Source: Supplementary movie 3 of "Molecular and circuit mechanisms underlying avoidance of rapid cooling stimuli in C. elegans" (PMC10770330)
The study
The authors cool worms at controlled rates within their physiological temperature range, score their movement, and image calcium in single neurons to ask which neurons and circuits take part. For imaging, a day 1 adult grown at 20.5 °C is glued to an agar pad in M9 buffer, with the tip of the head left free, on a Peltier-controlled stage under a 40x objective.

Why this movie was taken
It belongs to a series testing different cooling rates on ASH, a pair of head sensory neurons known to detect several aversive stimuli. The worm is wild-type and expresses the calcium sensor GCaMP6f in ASH (brighter when calcium rises). The display is false-coloured; no colour key is given. An arrow labels ASH. The inset plots temperature against time: 20.5 °C for about 5 s, cooling at 0.4 °C/s to about 15 °C by about 19 s, then a hold near 15 °C. Yellow text gives the current cooling rate. Frames are about 0.33 s apart; the printed clock runs to about 50 s. No scale bar.

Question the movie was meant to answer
Does ASH calcium change during cooling at this rate, and if so, when?

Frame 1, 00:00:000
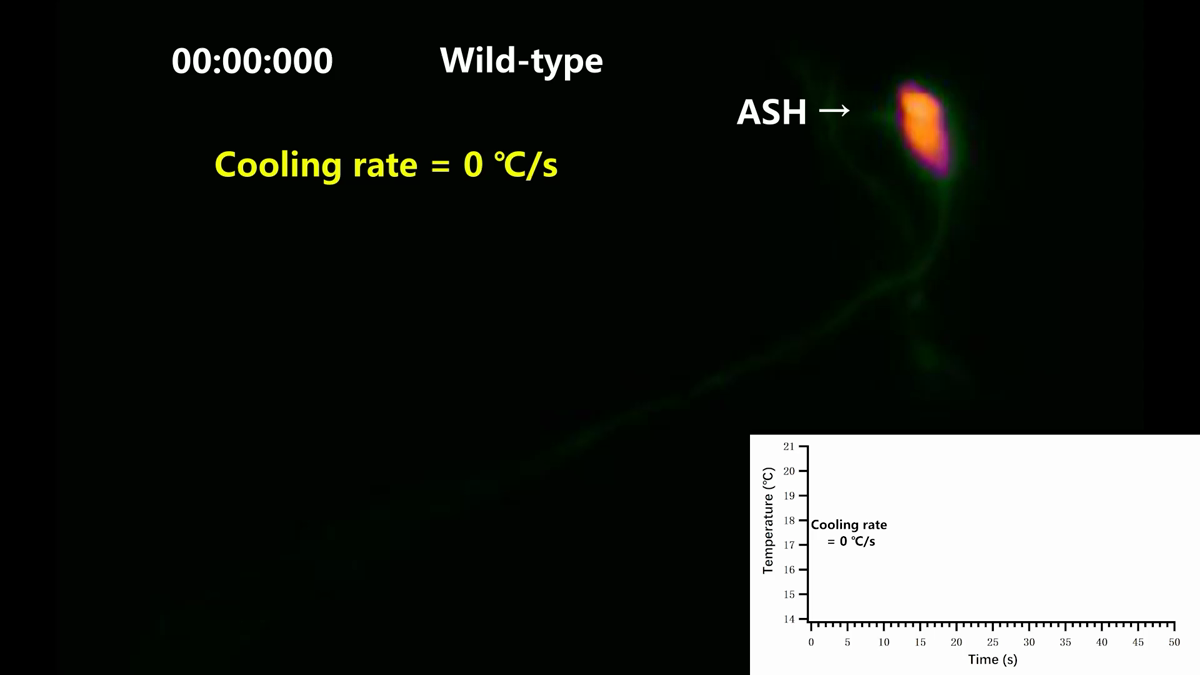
ASH is a paired ciliated neuron of the amphid, the worm's main head sense organ. Its dendrite runs to the nose tip, where a cilium meets the outside world, and its axon enters the nerve ring. In other work, noxious chemicals, high osmolarity and nose touch open channels in ASH, many of them requiring the TRPV subunits OSM-9 and OCR-2. The cell depolarises, calcium enters partly through voltage-gated channels, and glutamate release onto command interneurons such as AVA drives backing away. Here the question is whether a fall of about 5 °C, at 0.4 °C/s and within the comfortable range, also engages this neuron. A rise in GCaMP6f would show that ASH is active, but not whether it senses cooling itself or is driven by other neurons.

At this moment ASH is at its growth temperature, with cooling not yet begun (0 °C/s). GCaMP6f is strongest in the cell body, while the long, thin process leaving it, probably the dendrite heading for the nose, is faint, as expected from its small volume. The soma's brightness combines sensor abundance with resting calcium, so it serves as a baseline rather than evidence of activity.

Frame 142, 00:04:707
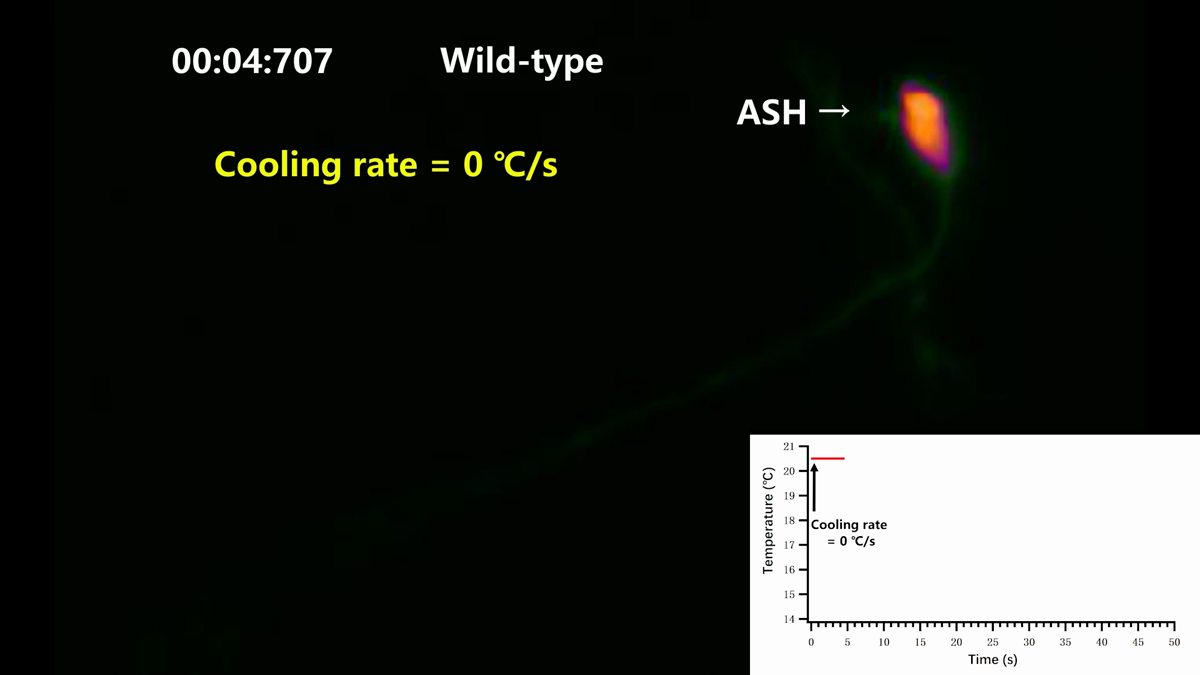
ASH stays without a calcium transient through the whole pre-cooling period, but its GCaMP6f signal is already fading. With the worm held at 20.5 °C, the cell body loses roughly a tenth of its displayed brightness in under five seconds, smoothly and with no step, and the dendrite and fainter processes nearby dim slightly too. The soma hardly moves and stays sharp, so bleaching of the sensor is the likeliest cause, although resting calcium settling after the light came on is possible.

This stretch is a useful control in two ways. In other work, ASH is among the head neurons linked to avoidance of short-wavelength light [PMC12135013], and it also responds to touch, so the excitation beam or the glue could have activated it. No rise of that kind appears, although a response that began before recording would be missed. The fade also cannot be due to cold, because cooling has not begun. A clear rise after cooling starts would therefore be hard to blame on illumination or handling alone, while a continued slow fall would need no thermal explanation.

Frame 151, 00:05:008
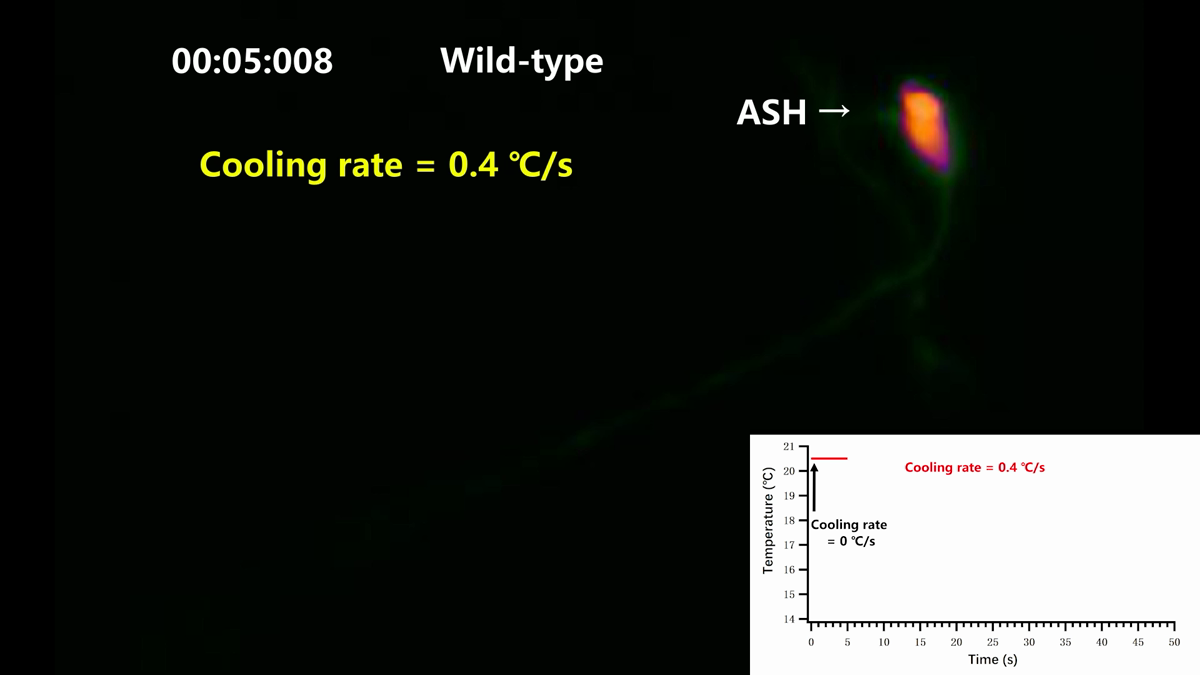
ASH is still at resting calcium as the cooling ramp is switched on. GCaMP6f in the cell body and dendrite matches the pre-cooling level, and the temperature trace still sits at 20.5 °C, so the neuron has had essentially no cooling to respond to yet. This lack of change says nothing about cold sensitivity, but it does fix the moment from which any delay should be counted.

That delay will be informative. A neuron tuned to the rate of cooling would probably respond soon after the ramp begins, while one that needs a certain temperature, or a certain total drop, would stay quiet until the worm has cooled further. At 0.4 °C/s each degree takes about 2.5 s, slow compared with GCaMP6f's rise, so the two should be separable. Cooling can also alter the sensor's own brightness and kinetics, so a gradual drift following temperature would be weaker evidence than a distinct transient.

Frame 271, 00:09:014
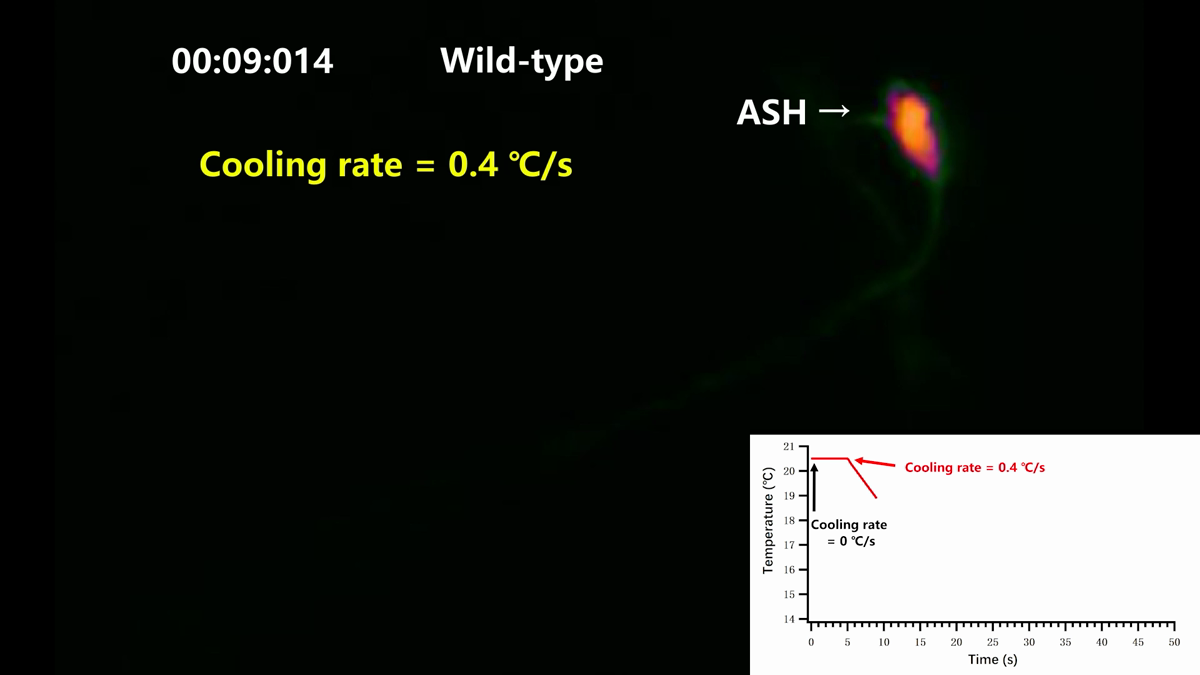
ASH has not mounted a calcium response to the first four seconds of cooling. The worm has fallen about 1.6 °C, to roughly 18.9 °C, yet GCaMP6f in the cell body ends about 8% lower, still sinking no faster than before cooling began. Around 7 s the core dims and blurs briefly, then recovers as the soma shifts by about a quarter of its width and turns slightly. The distal dendrite fades while a short process beside the soma comes up more sharply. Some parts sharpen as others fade, so a small head movement that tilts the neuron through focus explains the mix better than calcium entering or leaving the whole cell.

This weakens the idea that ASH fires as soon as temperature starts to fall. GCaMP6f would probably have reported a strong onset response by now, unless the worm's tissue lags behind the plotted temperature. Still possible are a neuron that must integrate cooling for several seconds, one that needs a larger drop or lower temperature, slow recruitment through other neurons, or no cold response at all. Depolarisation too weak to open many calcium channels could also go unseen.

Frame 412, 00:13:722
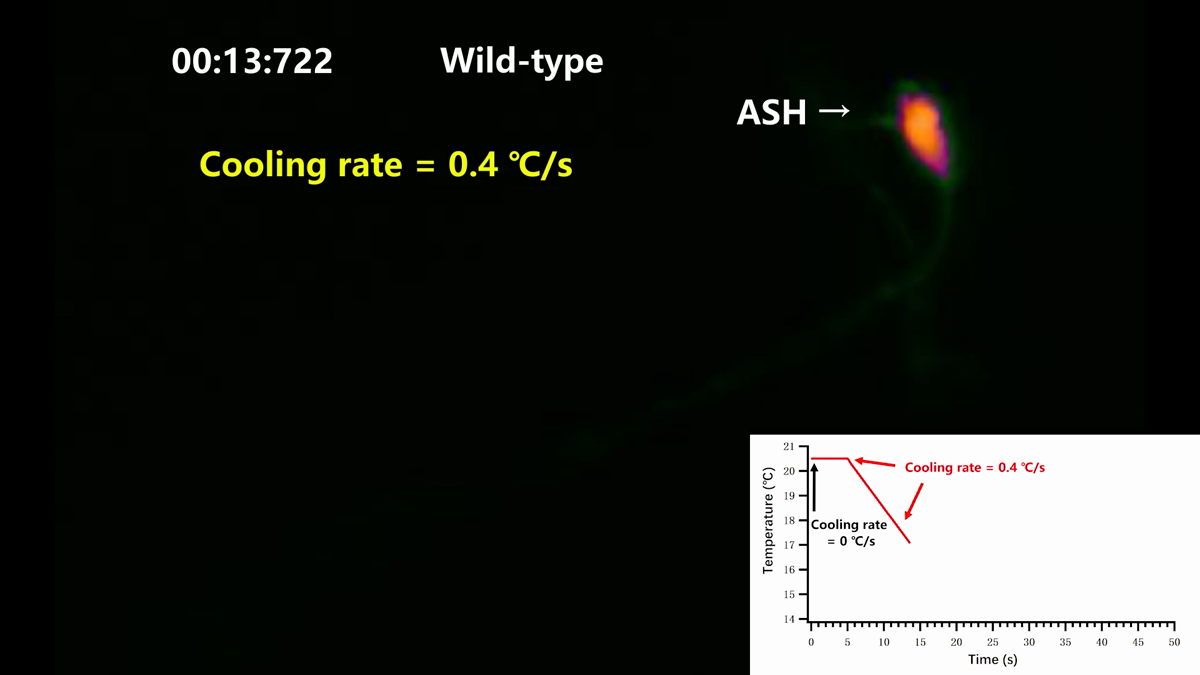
ASH still shows no distinct calcium transient after almost nine seconds of cooling. The worm has dropped about 3.4 °C, to roughly 17.1 °C. GCaMP6f in the cell body pauses in its fade and ticks up by one or two per cent near 10 to 11 s, with the dendrite marginally brighter, then resumes falling and ends about 3% below its level at 9 s. That tiny upturn comes while the soma is displaced and begins drifting back, so a better focus is the likelier cause. A weak, brief calcium rise in one neuron cannot be excluded, but it neither grows nor lasts as cooling continues.

The silence now counts against a simple trigger at any temperature above about 17 °C, allowing for some thermal lag in the worm. In other work, the salt-sensing neuron ASER mediates cold sensing through the receptor GLR-3, with a reported threshold near 20 °C [PMC8099987], so ASH does not appear to share such a threshold here. Cooling also slows the pumps that clear calcium, but entry probably falls or stays low enough to keep the balance. A response needing a larger drop, or a delayed one relayed by other neurons, remains possible in the last third of the ramp.

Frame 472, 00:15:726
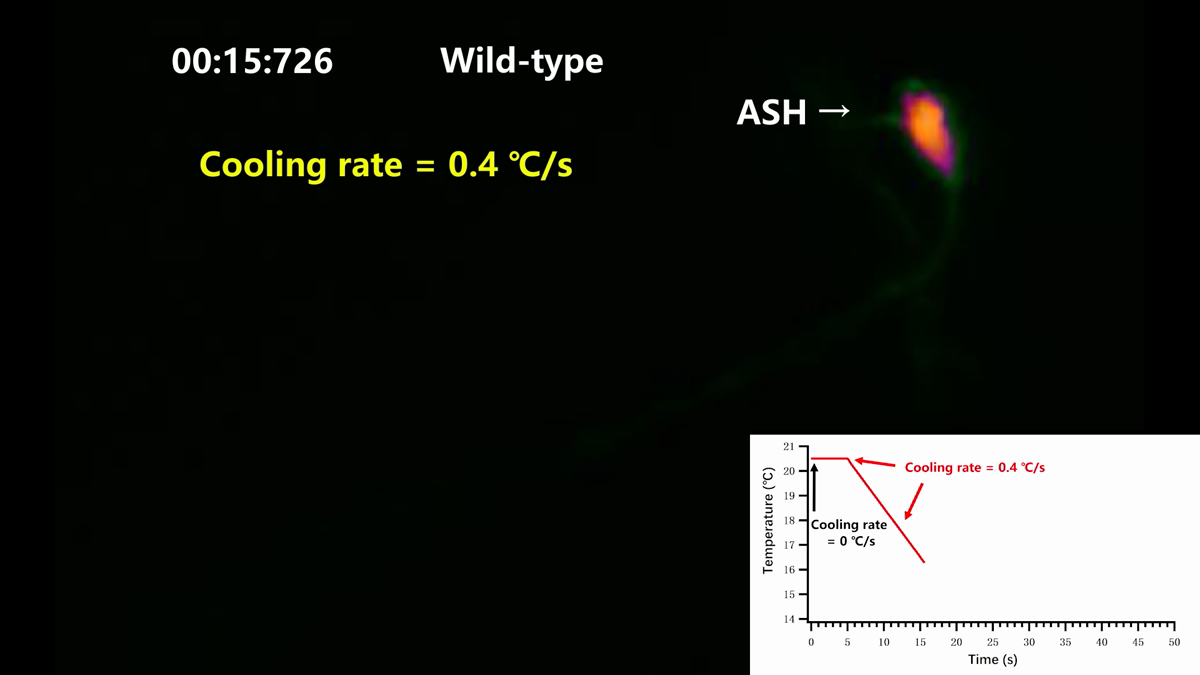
ASH shows no calcium rise as the worm cools from about 17.1 to 16.3 °C, bringing the total drop to roughly 4.2 °C. GCaMP6f in the cell body neither jumps nor climbs; it slips by a further 3 to 4%. Its bright core changes outline slightly as the soma moves a little together with its dendrite, which also fades slightly, so slight head movement is the likelier cause of the shape change than local calcium entry.

The fall is no faster than the fade at 20.5 °C before cooling, so it gives no sign that cold is shutting down a resting calcium influx. Inhibition could still go unseen, because GCaMP6f reports poorly when calcium is already low. Any temperature threshold for ASH in this worm is now probably below about 16 °C, allowing for thermal lag. Only about 1.3 °C of the ramp remains, so a response driven by ongoing cooling has little time left to appear, while a delayed one could still emerge during the hold.

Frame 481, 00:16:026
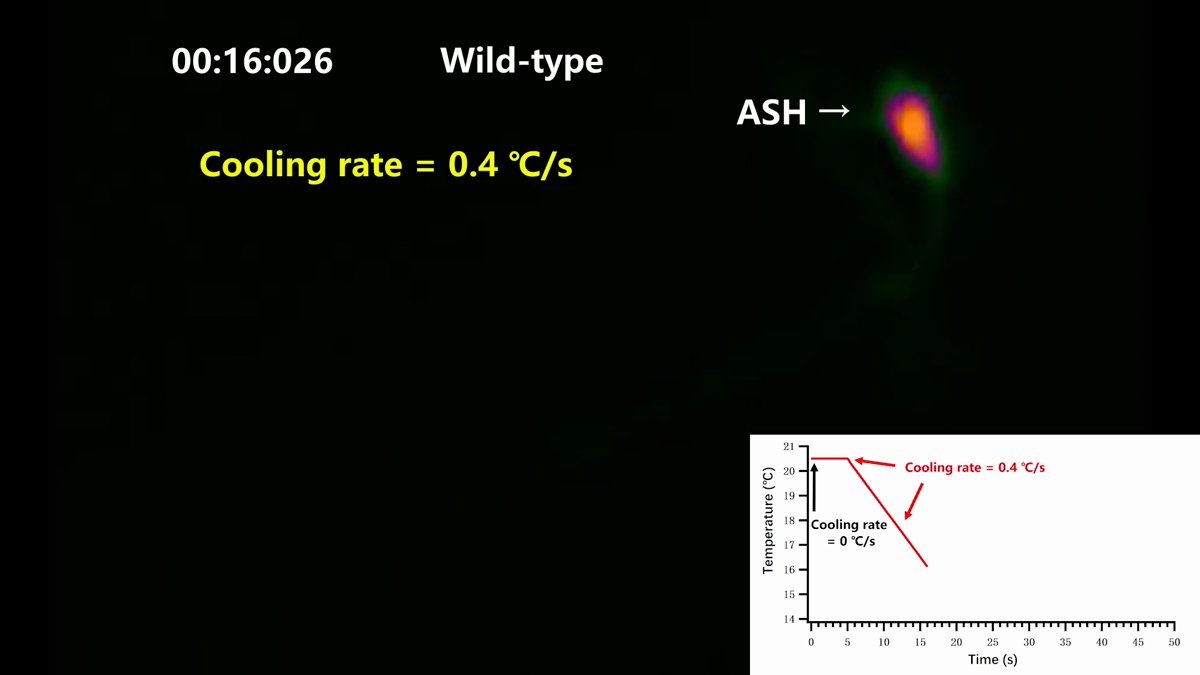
ASH still shows no calcium rise, but the tissue around it moves abruptly as the worm cools to about 16.1 °C. From one camera sample to the next, about 0.3 s apart, the cell body and the base of its dendrite shift together by about a quarter of the soma's width and lose sharpness, and the fine process beside the soma almost disappears. The soma's bright core shrinks while a dim halo spreads around it, yet the light summed over the whole cell body changes by only about 1%. The neuron has therefore moved partly out of focus: pumping calcium out would have lowered the total, whereas blur merely spreads it.

The likely cause is a brief contraction of head muscle or the pharynx, which glue would not fully prevent, although a jump of the stage or a refocus could look the same. If the worm did move, ASH was not visibly active beforehand, so other neurons or spontaneous motor activity probably drove it. Small brightness changes just after this shift need caution; a large rise would still be convincing.

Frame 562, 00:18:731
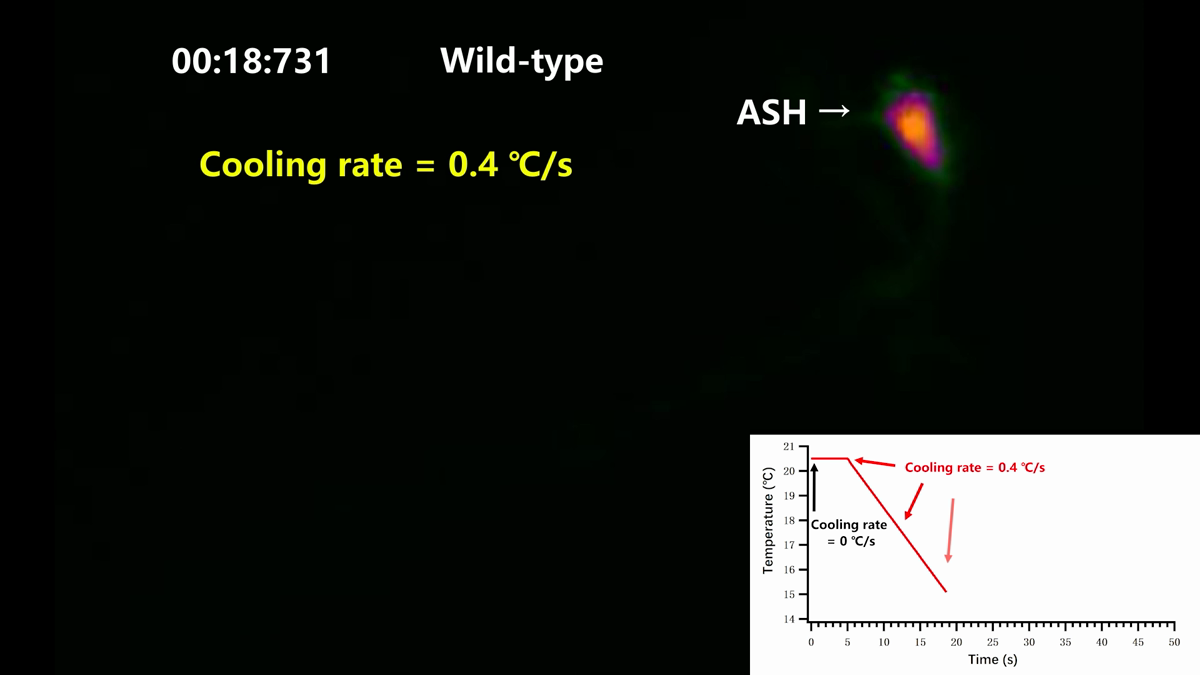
ASH reaches the end of the cooling ramp without mounting a visible calcium response. As the worm cools from about 16.1 to 15.1 °C, GCaMP6f in the cell body sinks by another 5 to 6%: the bright core shrinks slowly and neither spreads through the soma nor intensifies, and the dendrite stays faint. Within about a second the soma's edge sharpens a little and the fine process beside it becomes faintly visible again, without overall brightening, before some of that sharpness is lost. That partial recovery fits a movement or focus change at 16 s rather than a fall in calcium.

Nearly 14 s of cooling, a total drop of about 5.4 °C, has therefore not evoked a detectable response in this ASH neuron. Cooling at 0.4 °C/s may be too slow to activate it, perhaps because any cold-evoked current is small or adapts as fast as it builds. ASH may instead lack cold sensitivity in this range; this movie alone cannot separate these. The coming hold will test for a delayed response, including one due to thermal lag.

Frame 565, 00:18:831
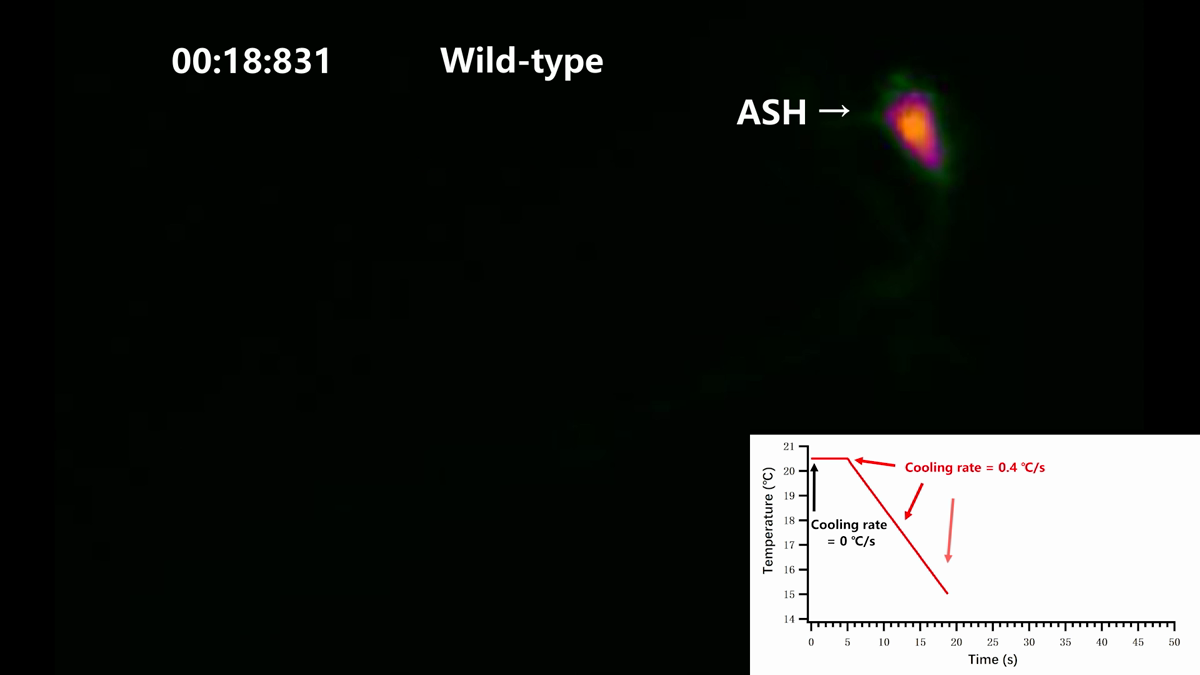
ASH is still without a calcium response as the cooling-rate label disappears, with the worm at about 15.0 °C. These two moments fall within one sampling interval of the camera, about 0.3 s, so the unchanged GCaMP6f in the cell body and faint dendrite is no evidence about how the neuron reacts to the end of the ramp. The temperature trace is in fact still descending at its full slope, so the ramp has not quite ended.

The stimulus is about to change in kind: the worm stays cold, but its temperature should soon stop falling. A neuron driven by the rate of cooling loses its drive then, whereas one driven by absolute cold keeps it. A calcium rise within a second or so of that point could be an off-response, a rebound when a cooling-evoked inhibition lifts, although thermal lag could mimic it. A later rise would fit slow sensing of cold, input from other neurons or spontaneous activity.

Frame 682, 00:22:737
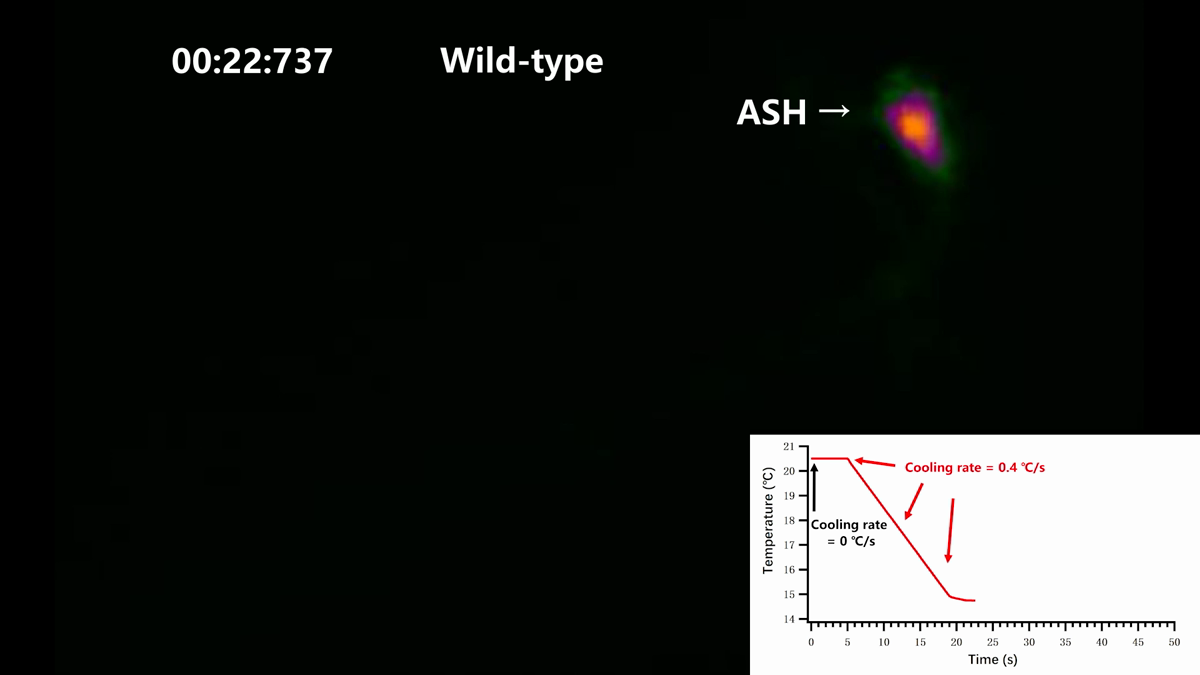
ASH gives no visible off-response as cooling ends and the worm settles into the cold. Over almost four seconds, GCaMP6f in the cell body shows no transient and loses about 7% of its brightness. The hottest part of the core shrinks by nearly a third inside an outline of almost constant size, which leaves the dim rim wider, and the already faint dendrite fades further. Bleaching with some slow focus drift explains this pattern better than a fall in calcium, though a small decline cannot be excluded.

The temperature trace bends at about 19 s, near 14.9 °C, then eases to about 14.75 °C. A rebound from cooling-evoked inhibition would probably have appeared by now, so this silence weakens that idea, as well as the idea of a response delayed by a second or two of thermal lag. ASH has also now spent several seconds just below 15 °C without visible activation, so absolute cold at this level is not a prompt trigger here. Slower recruitment through other neurons remains possible.

